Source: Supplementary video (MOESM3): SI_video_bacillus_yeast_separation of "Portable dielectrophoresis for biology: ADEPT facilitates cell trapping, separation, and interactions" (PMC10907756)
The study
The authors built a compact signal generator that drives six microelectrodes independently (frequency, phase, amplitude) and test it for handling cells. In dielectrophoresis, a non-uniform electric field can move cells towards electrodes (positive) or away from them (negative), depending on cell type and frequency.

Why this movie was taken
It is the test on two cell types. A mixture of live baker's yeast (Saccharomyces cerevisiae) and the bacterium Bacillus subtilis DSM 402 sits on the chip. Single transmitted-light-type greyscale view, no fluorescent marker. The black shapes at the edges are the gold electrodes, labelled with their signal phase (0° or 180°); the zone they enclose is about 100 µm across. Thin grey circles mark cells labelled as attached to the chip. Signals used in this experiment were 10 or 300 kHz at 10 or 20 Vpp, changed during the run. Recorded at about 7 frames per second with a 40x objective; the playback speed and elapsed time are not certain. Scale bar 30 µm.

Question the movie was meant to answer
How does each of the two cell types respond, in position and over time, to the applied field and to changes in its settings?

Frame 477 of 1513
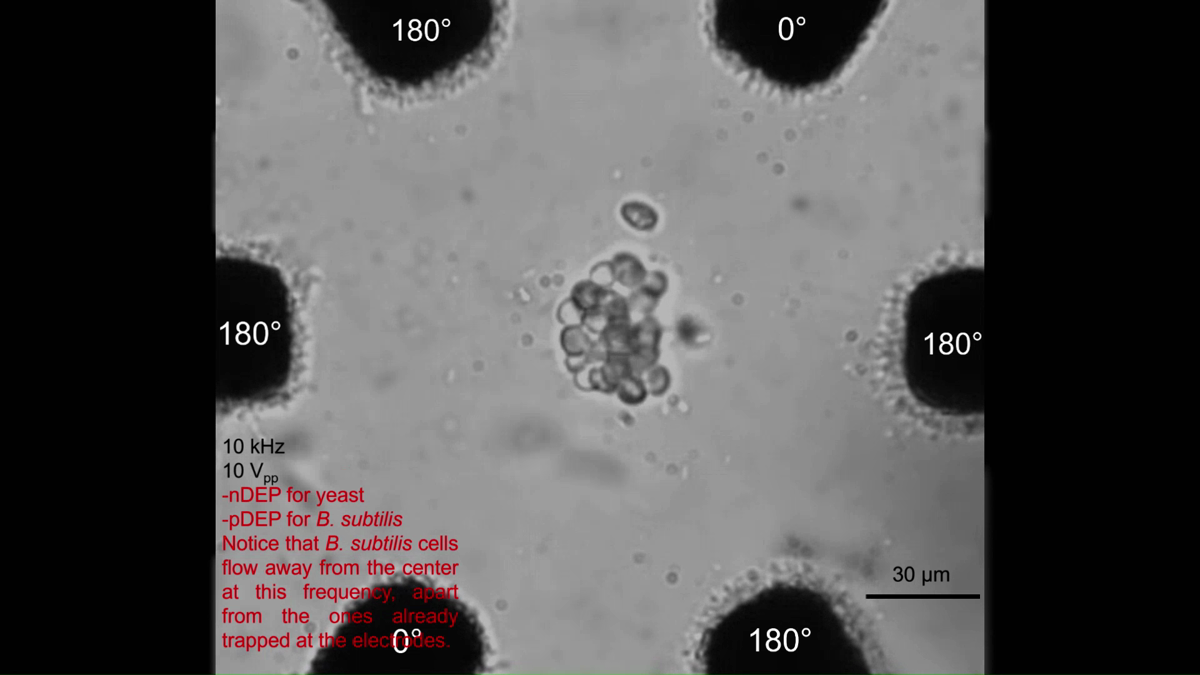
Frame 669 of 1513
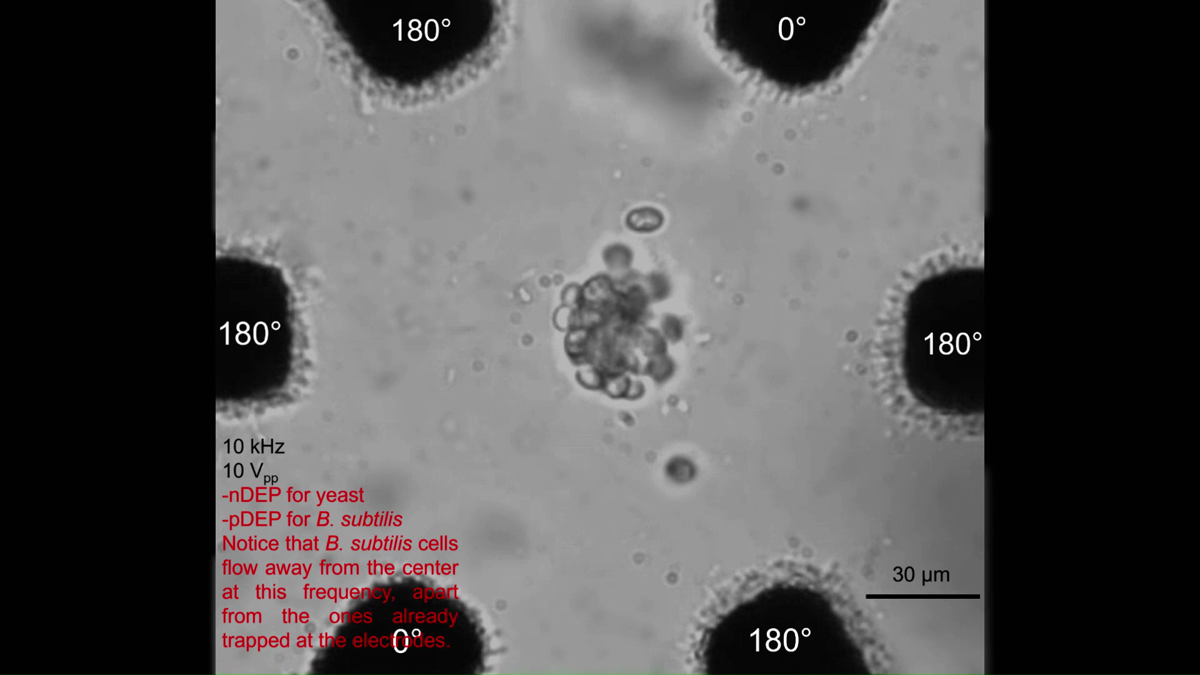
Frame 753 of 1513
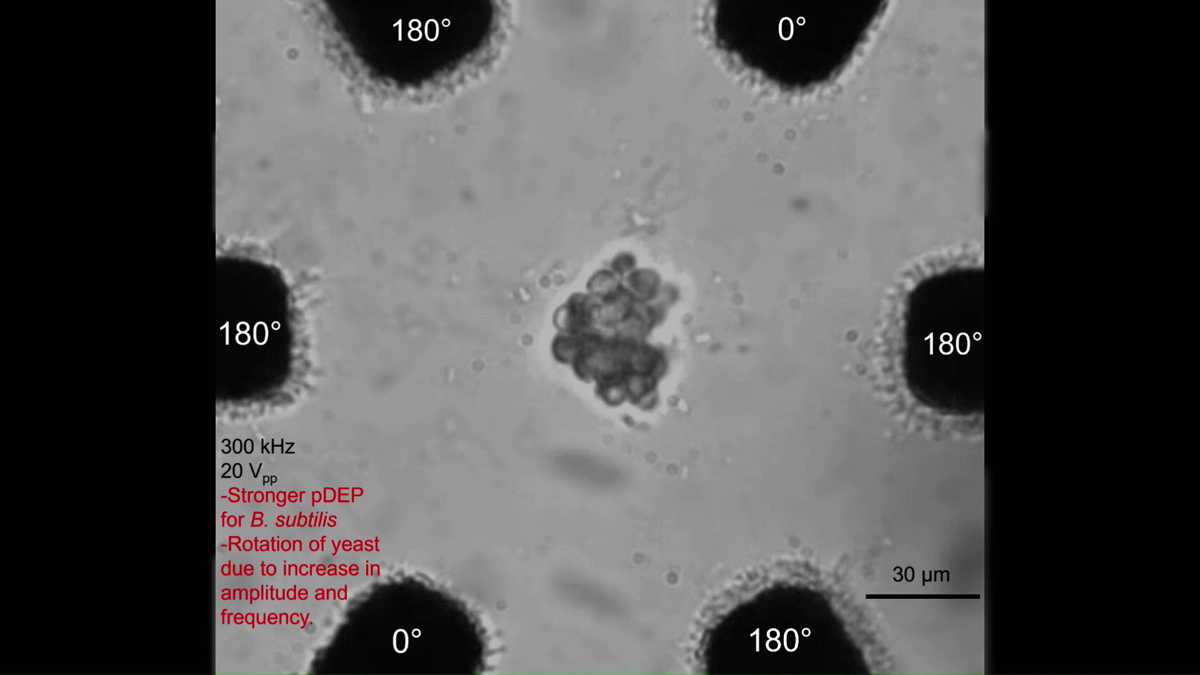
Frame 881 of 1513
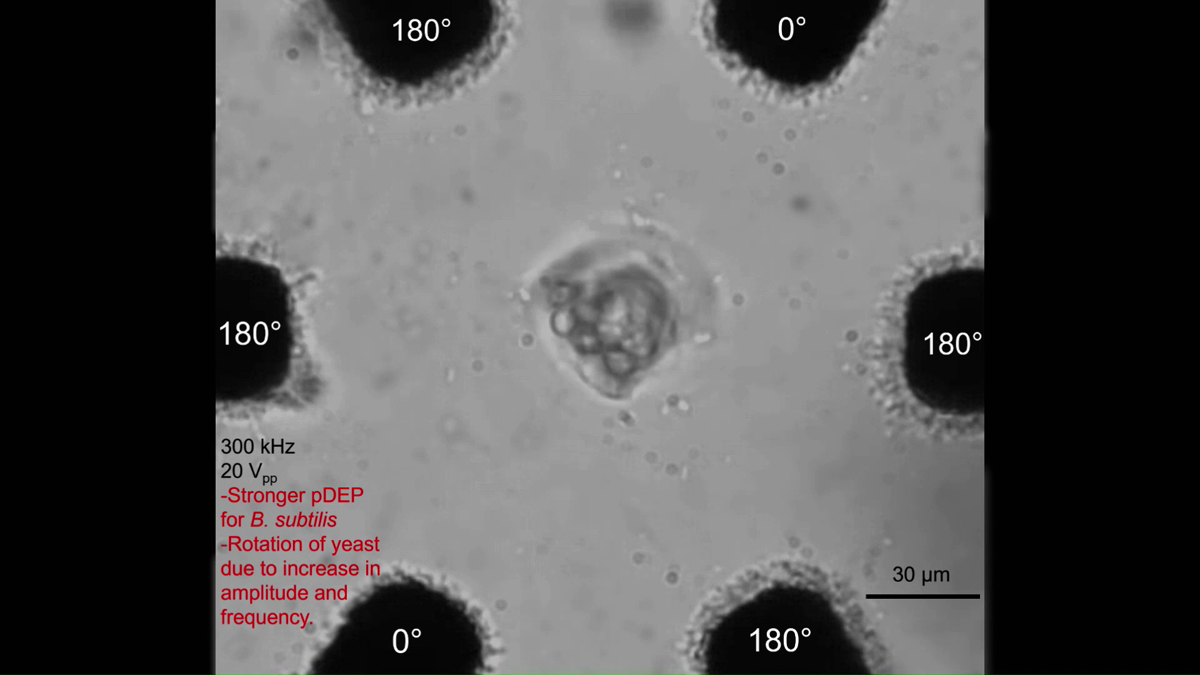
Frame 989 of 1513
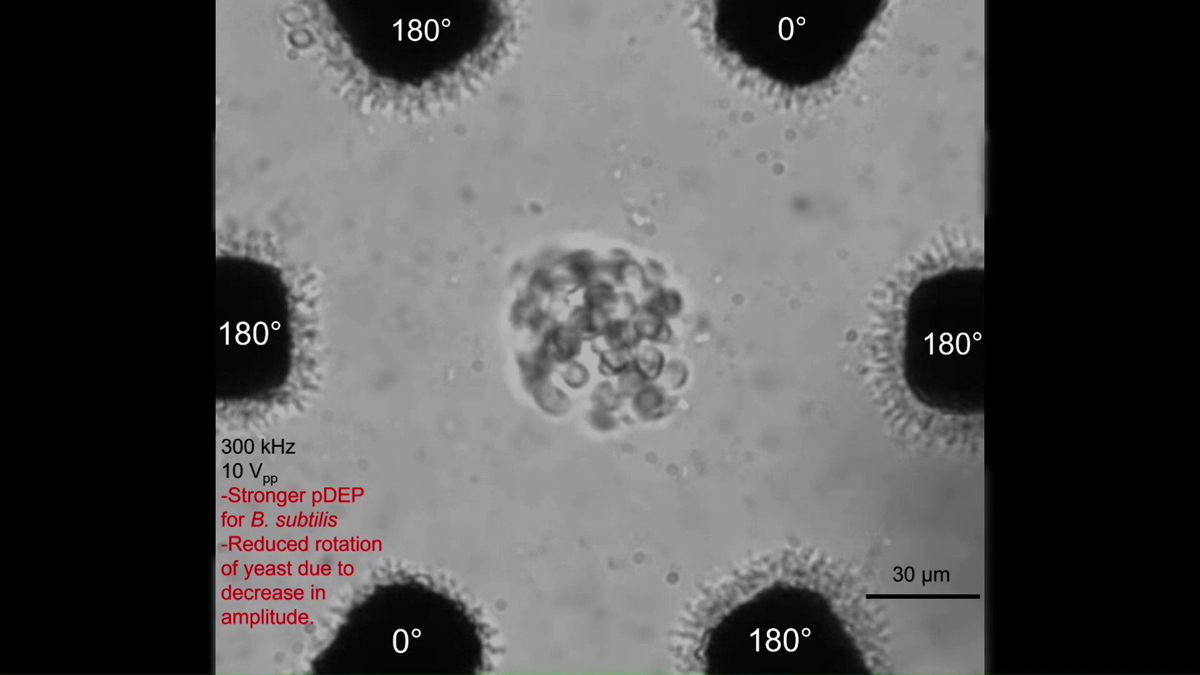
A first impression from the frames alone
The yeast cluster may act as a fluid of spinning cells with a driven edge. Seen: a lone yeast spins counterclockwise at 10 kHz, 10 Vpp, about one turn per 27 frames (about 13° per frame), while the nearby cluster turns the same way by only a few tenths of a degree per frame or less. At 300 kHz the group orbits in the same sense, with the rim about 1.5 times faster in angle than the inner ring, a nearly still centre and constant exchange of neighbours. That is not rigid rotation. Established: in colloidal spinner fluids, contacts suppress individual spin and the torque appears as a flow concentrated at the edge; close to a field null, field squared (and so electrical torque) also rises outward. Inference: each yeast may receive the same torque, free cells spin fast, and crowding converts spin into a rim current. Electrothermal circulation around a passive cluster is the main rival.

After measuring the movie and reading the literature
Trapped yeast cluster swirls, fastest at its rim
In one recording of an electrical trap, one lone yeast cell spun steadily, and the yeast cluster later swirled the same way with its edge turning about twice as fast as its middle; a rotating electric field is the likely but untested cause.

What could not be tested comes first. No movie shows a yeast-free trap, a reversed phase order or 300 kHz in a second sample, and spins inside the cluster were not resolved. The cause is therefore inferred, from one recording with one cluster and one measured lone cell.

The observation holds. At 10 kHz a lone yeast beside the cluster turned counter-clockwise in 75 of 75 steps, about 12.6 degrees per frame, while the cluster turned the same way at 0.3-0.5. From frame 877 the cluster swirls. At 300 kHz, 10 Vpp, inner cells move at 1.3-2.3 degrees per frame and the rim at 3.3-3.8; the rim led in 6 of 6 sub-windows, and neighbours exchange. Motion stops at about 1159. Captions do not mark the switches reliably: the 300 kHz, 20 Vpp caption appears at about 751.

What drives it? This movie labels the electrodes 0 and 180 degrees, which would not turn an isolated round cell. The text gives 0, 90, 180, 0, 90, 180, and MOESM5, the same recording seen from the other side, is labelled 0/90/180. By my calculation those phases make a rotating field that vanishes at the centre and strengthens outward. Ordinary electrorotation would then spin an outlying cell and favour a fast rim, without crowding having to suppress spin. The same field should also push cells round the trap directly.

Specks outside the cluster circulate the same way but slow from 3.7 degrees per frame at the rim to about 0.5 at 1.4 rim radii and almost none beyond 205 pixels. That suggests the cells drive the fluid, but specks near the floor would look slow in any vortex, and strong flow exists at 10 kHz.

Two measurements went against this reading. Clusters in central traps with similar phases at 200 kHz barely turned: 0 of 2 independent movies repeated the swirl. And the late, larger cluster at the same nominal 10 kHz setting turned slower than the early one, not faster. Adhesion or weak torque at those settings could explain both; neither was tested. Radius is also mixed with height, since rim cells are blurred and inner cells sit in focus.

The source mentions the rotation as a nuisance cured by lowering amplitude; Fig. 4, the captions and the passages read give no profile. The nearest other paper opened, PMC10968096, rotates yeast by flow vortices without a radial profile. What remains new is the rim-fast profile with outside decay in one cluster. I judge it a new case of a known kind. Reversing the phase order should reverse the swirl.

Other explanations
1. Spinner fluid proper (contact-suppressed spin becomes an edge current), ~20%. For: common ccw sense, neighbour exchange, fast rim, outside flow fading. Against or unresolved: E^2 rising outward alone gives a fast rim; no spin resolved in the cluster.

2. Travelling-wave DEP: the same field's azimuthal phase gradient should push cells round the null (my derivation). Not separable from spin here; ~50% that it contributes a comparable share. Against: the lone cell spun without appreciable orbiting.

3. Electrothermal or AC-electro-osmotic vortex carrying passive cells, ~25%. For: strong flow exists at 10 kHz, blurred bacteria moving ~10-15 px/frame; ICEO vortices spin yeast elsewhere. Against: specks at 300 kHz are much slower than the rim. At 10 kHz no circulation was resolved around the lone cell, but correlations were too weak (0.05-0.4 at longer lags) to count as absence. Specks may lie near the no-slip floor, below the rim cells.

4. Floor friction: inner cells are in focus near the glass, rim cells blurred and probably higher, so radius is confounded with height. Likely contributes to the profile; untested.

5. Aliasing or playback artefact, <5%: orientation steps steady and below 90 deg per kept frame; static control ~0. Faster true spin aliased at every-third-frame sampling cannot be fully excluded for the lone cell.

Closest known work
PMC10968096 (opened, passages): nearest paper opened apart from the source. ICEO vortices rotate yeast cells and clusters; bigger objects turn slower. Same: yeast rotation by AC electrodes and the size trend. Differs: flow-driven, out-of-plane, no radial profile in the passages read.
PMC10907756 (source, opened): reports amplitude-induced rotation only.
PMC10336088 (abstract listing only): hundreds of optically driven micro-rotors with hydrodynamic spin-orbit coupling; colloids, optical torque.
PMC5691086 (abstract listing only): theory of fluids of self-spinning particles.
PMC6752768, PMC6771916 (abstract listings only): single-cell electrorotation.
PMC5899123 (abstract listing only): electrorotation and electrothermal flow coexist for Janus particles.
Left as new: the rim-fast angular profile and outside decay in one yeast cluster. Three searches, a thin base for novelty.

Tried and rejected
Threshold segmentation of the lone cell picked up debris; replaced by tracked filled outlines. Block-correlation flow mapping was sparse and mostly returned static debris; replaced by annular correlation and kymographs. Separating V^2 from V^4 by blur was inconclusive: half-width 4 deg static, 7 at 10 Vpp, 7.4-10.8 at 20 Vpp; 20 Vpp correlations 0.2-0.4 give no usable rate. Spin inside the cluster was not measured. Not run: lone-cell spin in the 200 kHz movies, and tracking of the late lone cells at 1384-1513, which were only viewed (an elongated cell touching the rim turns slowly at best by eye). Spin suppression as a needed cause was set aside, not disproved.

